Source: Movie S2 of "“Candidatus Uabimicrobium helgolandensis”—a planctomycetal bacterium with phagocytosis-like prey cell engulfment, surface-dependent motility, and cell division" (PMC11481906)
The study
The authors examine the shape and behaviour of "Ca. Uabimicrobium amorphum", a bacterium already reported to feed on other bacteria, and compare it with two amoebae of similar size. They use this knowledge to search for related bacteria in seawater.

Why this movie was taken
It is part of the basic description of how "Ca. U. amorphum" (strain SRT547, from a culture collection) divides, for comparison with the amoebae. The large cells are "Ca. U. amorphum"; the small cells around them are prey bacteria, probably Alteromonas macleodii, the prey named for this culture. It is a single panel of light microscopy, apparently phase contrast, with no fluorescent marker mentioned; colours do not report a label. There are 32 frames. The printed clock runs from 00:00:00 to 00:31:00, read here as hours:minutes:seconds, so about 1 min per frame. Scale bar 5 µm.

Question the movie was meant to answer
Does a large cell divide during the recording, and if so, how do its shape, position and movement change over time?

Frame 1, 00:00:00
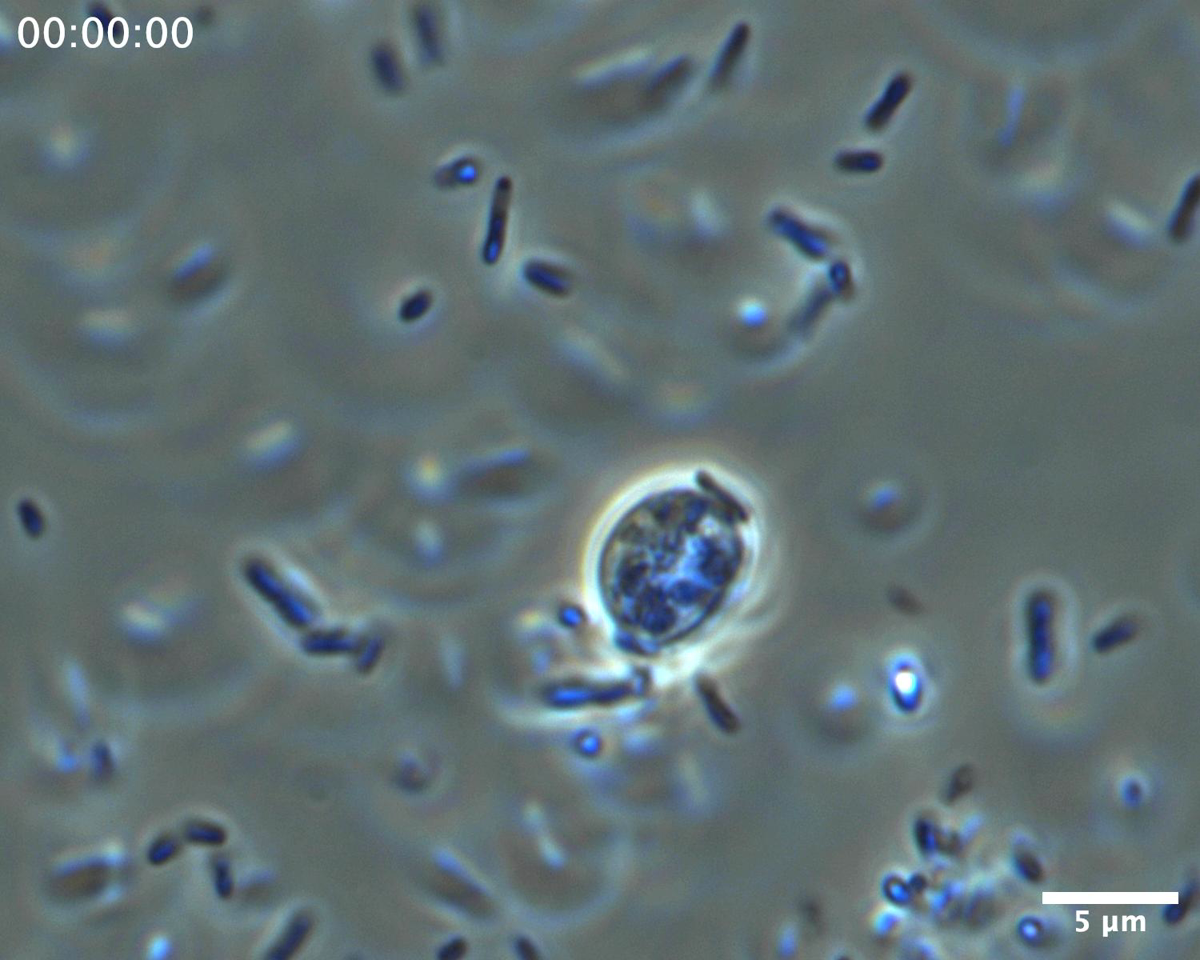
The large cell is "Ca. Uabimicrobium amorphum", a planctomycete that lives like a miniature phagocyte. Earlier work showed that it engulfs whole bacteria by folding its flexible surface around them, probably digests them in internal vacuoles, and glides over surfaces while changing shape (PMC6906331). Its food is the surrounding rods, probably Alteromonas, each 2–3 µm long, so a meal can be about half the length of its predator. How it divides is the open question here. Planctomycetes lack FtsZ, the tubulin-like protein that builds the constricting ring in most bacteria, and some bud while others split in two (PMC5147048); this species was described as splitting by binary fission (PMC6906331). A soft, flexible cell must also share out its several nuclear bodies and any half-digested prey between daughters. The recording will test whether this cell splits, and whether shape change and crawling accompany the split.

At the start the cell is a single compact oval, roughly 6.5 by 5 µm, with a smooth edge and no furrow or bud, so division has not visibly begun. Its interior is coarsely mottled with dense bodies, probably ingested prey and condensed cytoplasm or DNA, which phase contrast cannot tell apart. One rod lies flat against its surface and others sit close to the opposite end; contact is clear, but uptake is not shown. The rounded form could precede division or simply be a resting, well-fed state.

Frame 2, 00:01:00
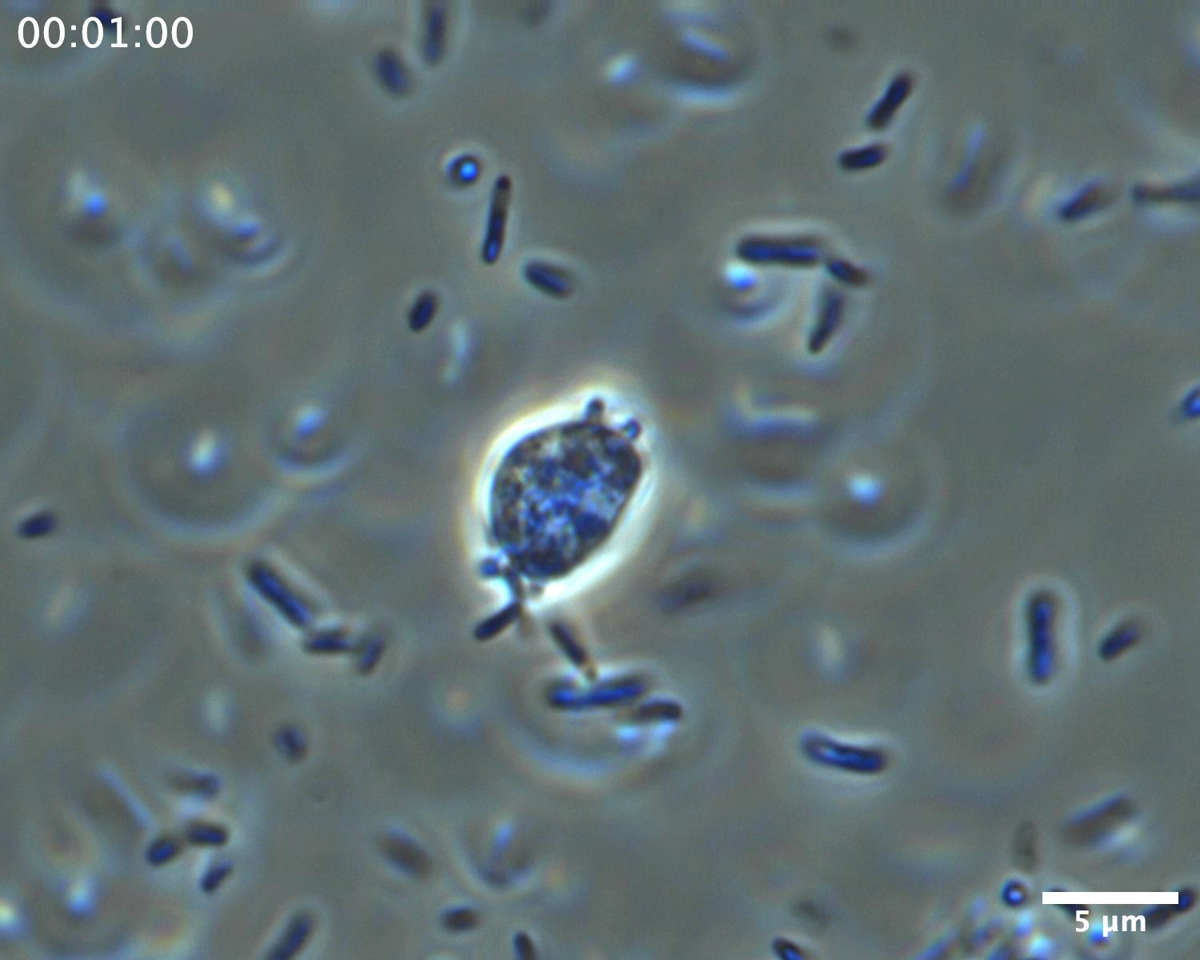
The predator is mobile while still undivided: it has shifted about 4.5 µm in one minute, nearly its own length, while several nearby rods stayed in place, so this is not a shift of the whole field. Gliding over the glass is the likely cause, as described for this species, although two time points cannot exclude passive drift or rolling. It has moved broadside to its long axis, and its trailing side has flattened while one end tapers, which suits a deformable envelope.

Prey remain associated with both ends. The rod that lay flat on the surface is no longer seen that way; two small bodies now project from that end, perhaps rods tipped upright, so its loss from view is not evidence of engulfment. A rod near the tapered end seems to have travelled with the cell, possibly tethered. The dense contents have a new pattern, from internal mixing, rotation or a focus change. No furrow or clear daughter bud is present.

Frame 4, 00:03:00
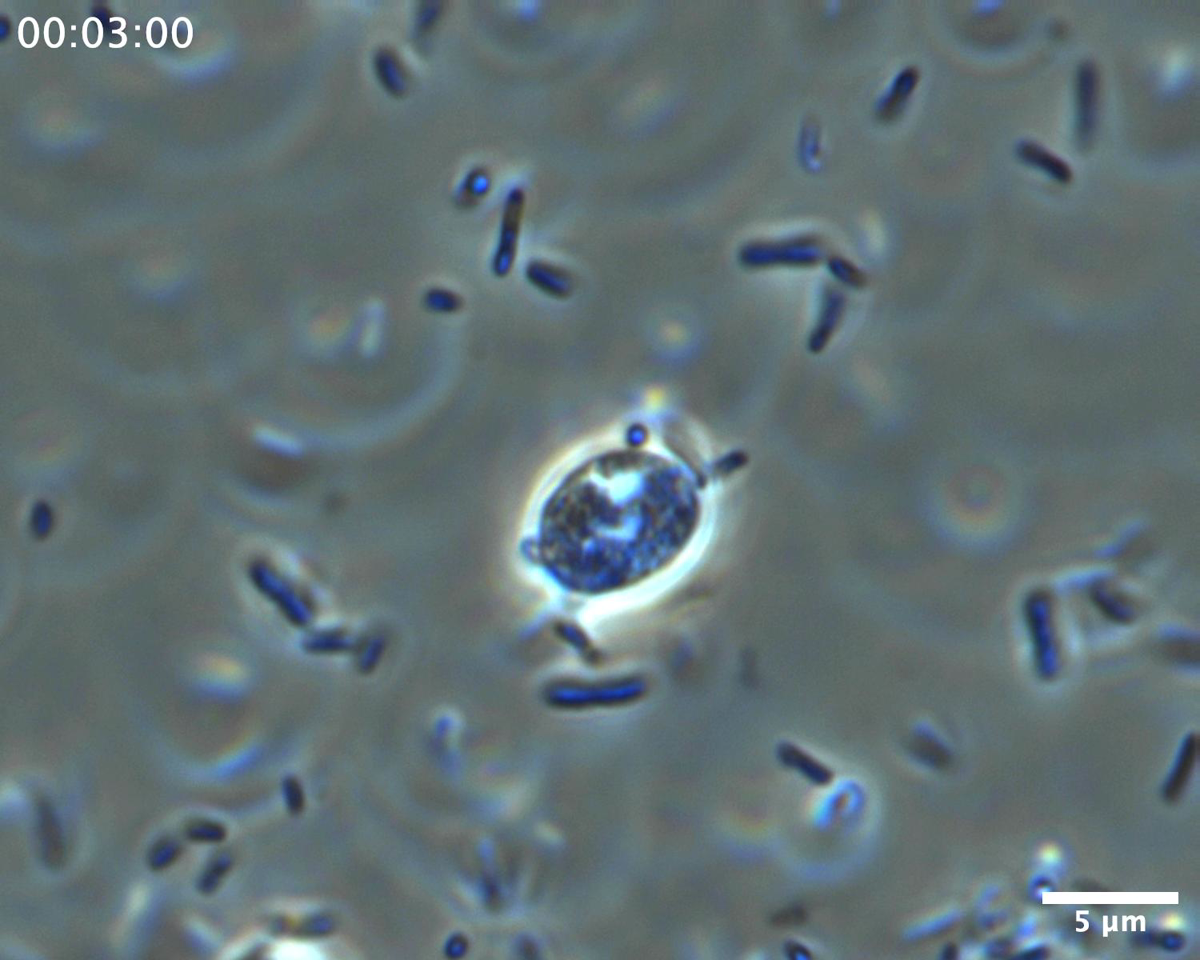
The predator reverses course without dividing. It moves about 2 µm one way by 00:02:00, then about 4 µm back the opposite way by 00:03:00, while the long rod below it and other settled prey hardly shift. A steady current would not produce that reversal, so active gliding on a weakly adherent surface is more likely, although jostling by swimming prey attached to it could also contribute.

Its envelope deforms and recovers within a minute: the cell becomes blunt and angular where prey cluster at two corners, then relaxes to a smooth oval of about 6 by 5 µm. A pale zone appears inside near the prey-bearing end and persists, with a changed outline. It might be a fluid-filled compartment, a surface pocket or thinner cytoplasm; rotation could also have exposed it. One rod now touches the cell end-on, with no uptake shown. The small projections are best read as prey or envelope, as there is no furrow or growing bud.

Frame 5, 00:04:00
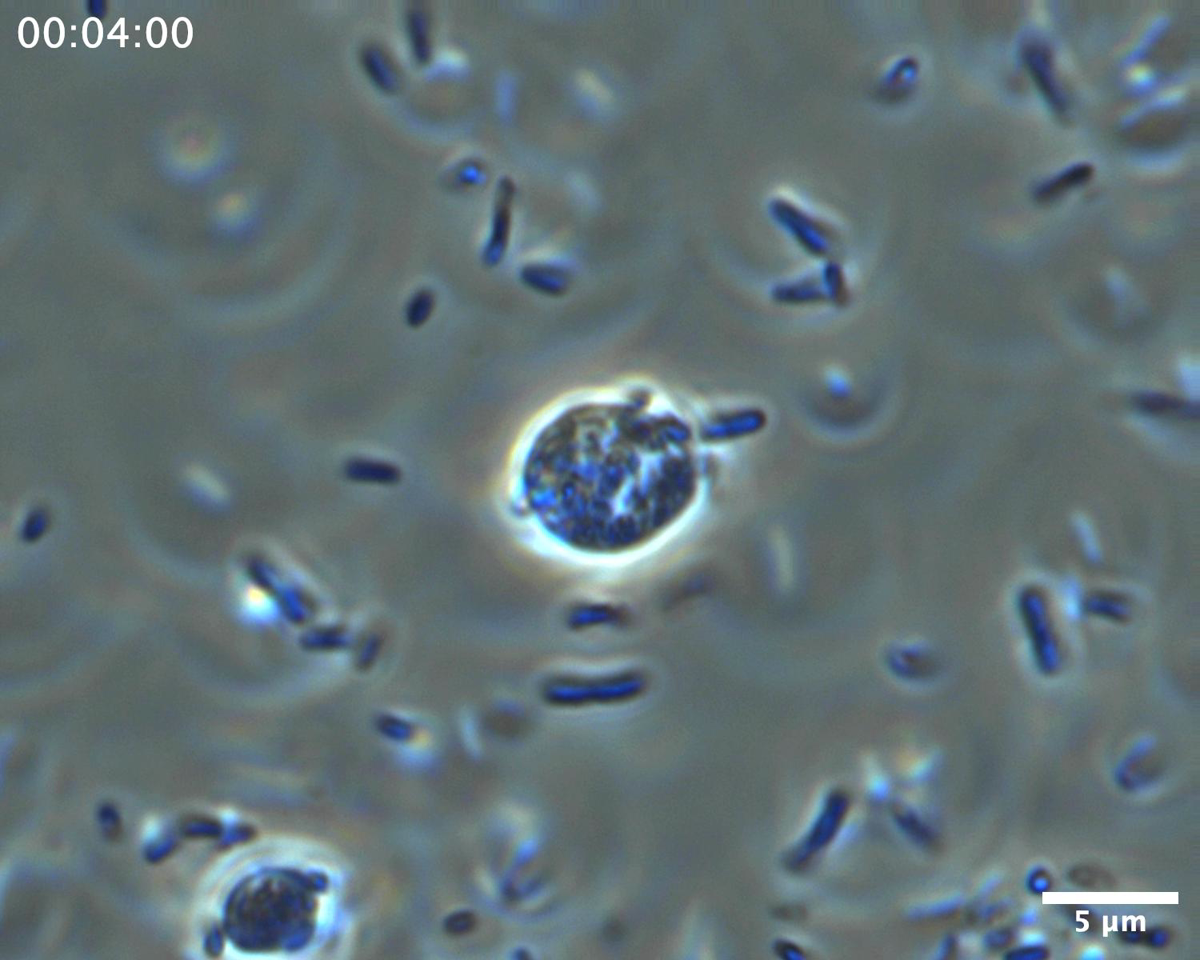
The predator turns again rather than keeping to its reversed course: it creeps about 1.7 µm, partly back toward where it was at 00:02:00, and stays a single rounded cell of about 6 by 5.5 µm with no furrow. Its gliding therefore has no lasting direction at this stage. The end-on rod travels with it and now lies flat, so it is probably held by its tip, whereas the rod on the opposite side is left behind across a gap. Contact with prey can therefore be lasting or transient, and neither rod is seen to enter.

The contents have been rearranged: the compact pale zone has become a narrow, branching cleft nearer the held rod. The small surface bodies keep roughly their places around the margin, so internal flow or a focus change now seems likelier than whole-cell rotation. Dark, rod-like bodies beside the attachment point could be prey, inside or overlying, or folded envelope.

A second, smaller large cell, only about 3.5 µm across, glides or drifts in from the edge, so it is not a daughter of this cell.

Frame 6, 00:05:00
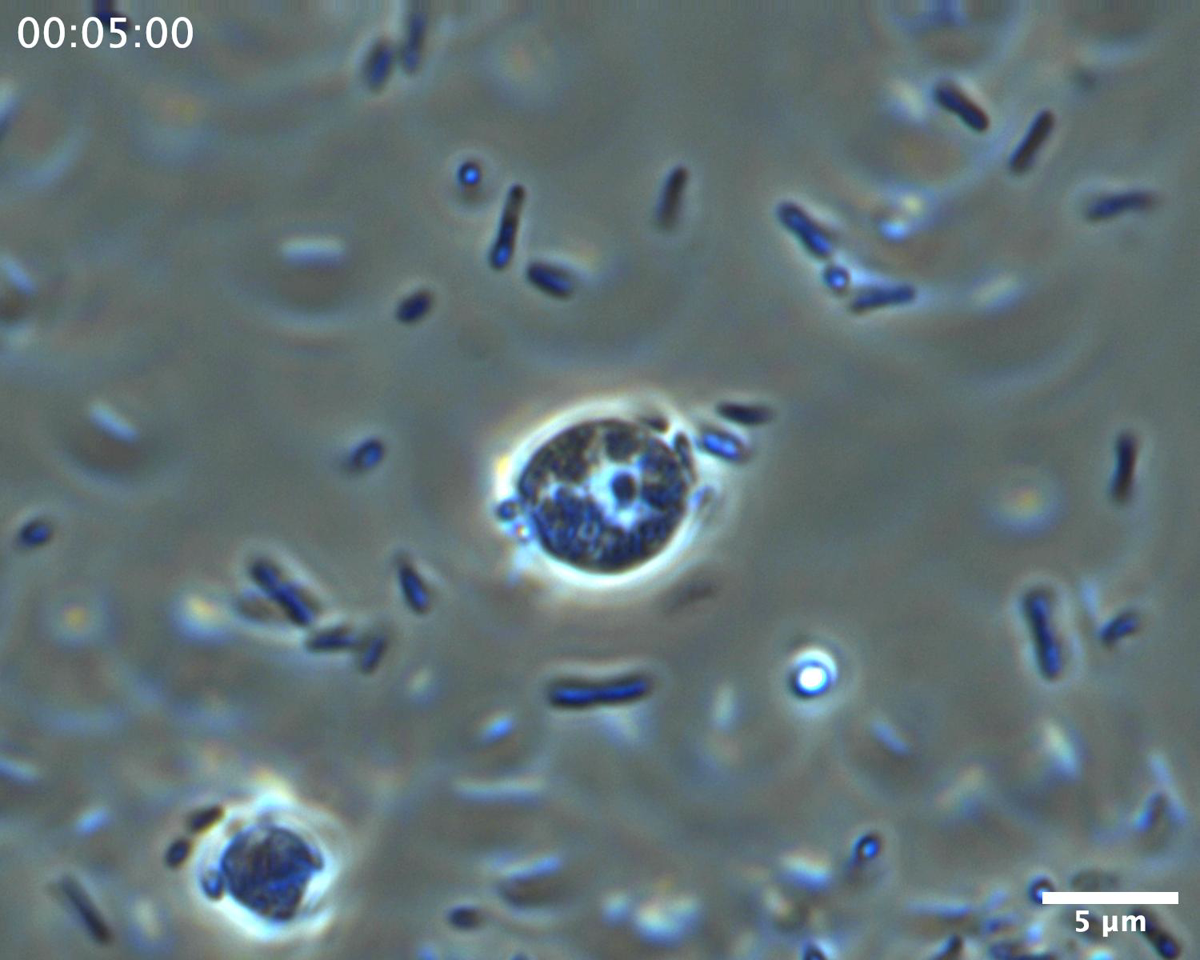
The predator's interior is being reorganised while the cell creeps less than 1 µm, stays about 6 by 5.5 µm and shows no furrow. The narrow cleft has become a broader, branching pale space around one compact dense body, under 1 µm wide. This probably reflects a fluid-filled compartment holding prey remains, since earlier work describes digestion in internal vacuoles. A rod seen end-on or a focus change could look similar, and the space does not cut the cell in two, so it is not evidence of division.

A rod keeps its place at the attachment site but looks shorter, probably because it has tilted, and a second rod now lies beside it. The short rod beneath the cell has gone, but its uptake was not seen.

The smaller large cell moves about 1.4 µm toward its neighbour, opposite to that cell's own movement, which argues against a shared current. Its outline has turned angular, with a notch on one side, so it too has a deformable envelope.

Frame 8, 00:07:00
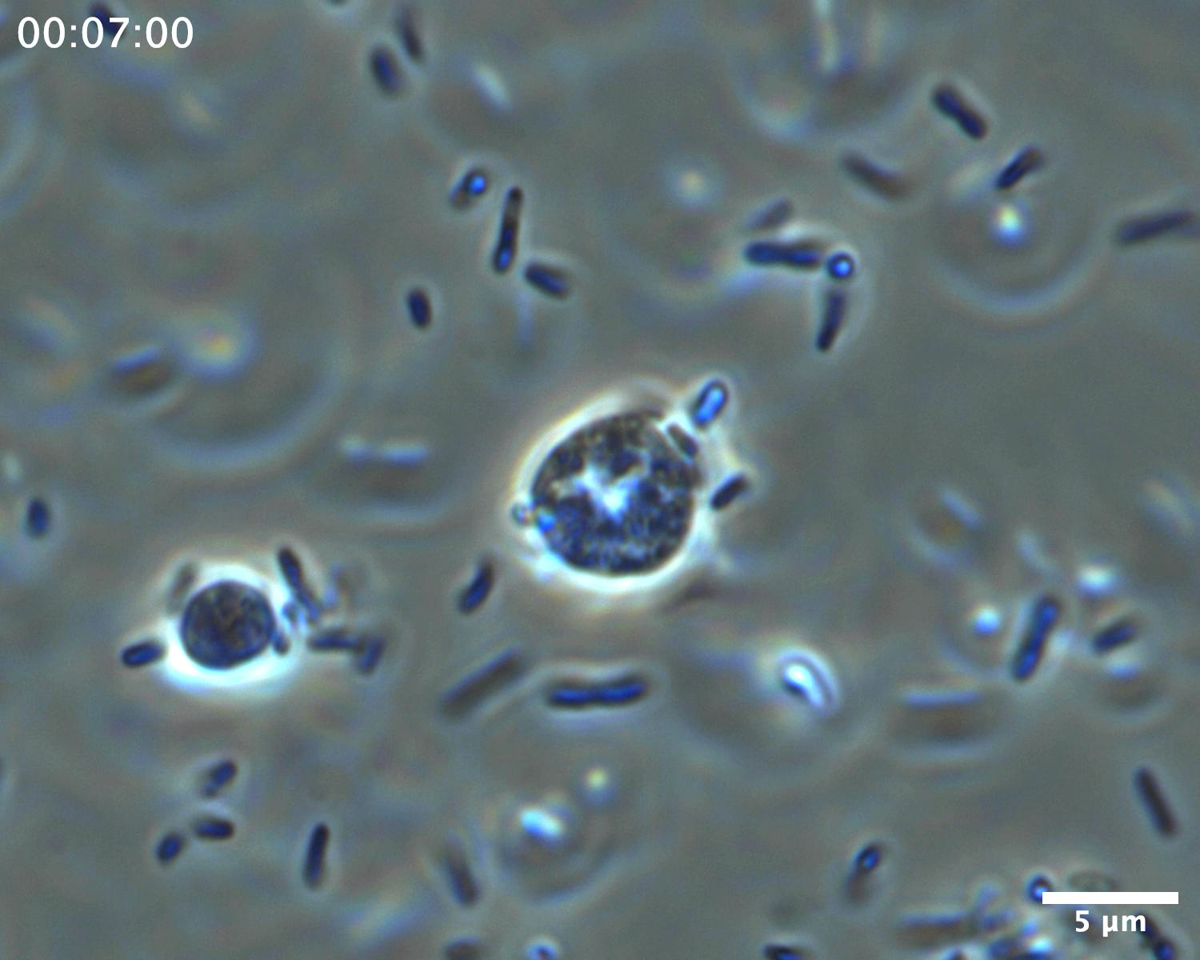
The two predators now behave differently: the smaller cell travels while the larger one stays almost in place. The smaller cell covers about 5 µm in the first minute and 4 µm in the second, more than its own width each time, leaving two short rods behind and stopping among a settled prey group. Because its large neighbour and many settled rods barely shift, gliding is likelier than a general current, though local drift is possible. Its angular outline relaxes to a circle about 3.4 µm wide. One long rod is displaced and reoriented where they meet, as if pushed or caught, but is not seen to enter.

The larger cell becomes briefly lemon-shaped toward its prey-bearing ends, then rounds up to about 6 µm without a furrow. A rod pivots there with one tip held, which suggests local adhesion. Its internal pale space persists, so it is probably a real compartment, but the dense body inside is no longer distinct; movement, focus or breakdown could explain that.

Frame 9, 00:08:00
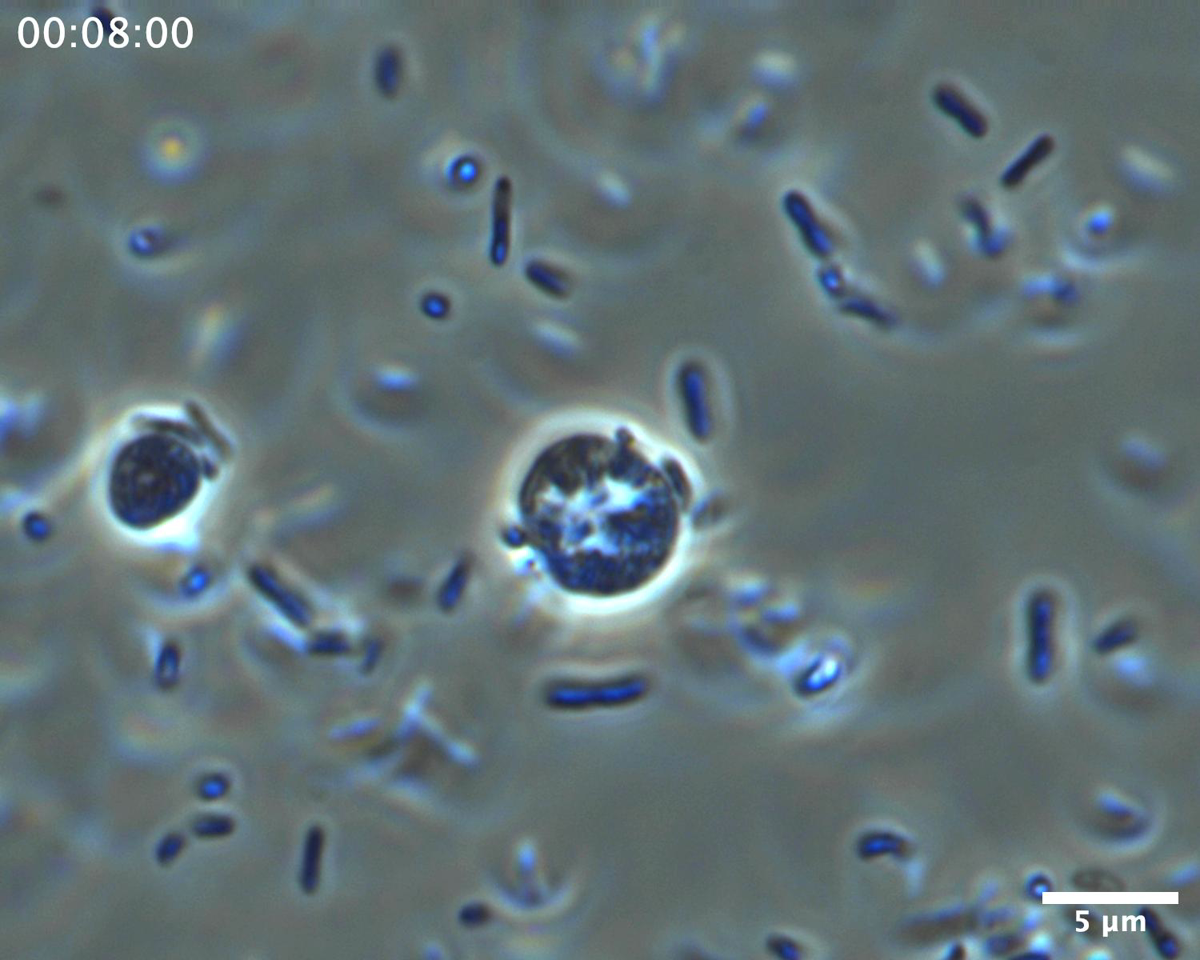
The larger predator is opening up its interior while staying undivided. The pale space has widened from a compact branching patch about 3 µm across to an irregular zone spanning most of the 6 µm cell, with small dense bodies inside it and a dense mass on either side. Swelling or merging of fluid-filled digestive compartments is the likeliest cause, although cell flattening or a focus change could enlarge the view. The contents now look partly parted in two, perhaps an early step toward division, but the outline is still round, with no furrow.

The cell creeps about 1 µm, carrying the small bodies at its margin, while the rod once held by its tip now lies flat beyond a gap, so that adhesion probably released.

The smaller predator travels another 6 µm, now away from its neighbour. The long rod it had displaced is left behind, making that contact transient, while two rods now lie along its flank; neither is seen to enter.

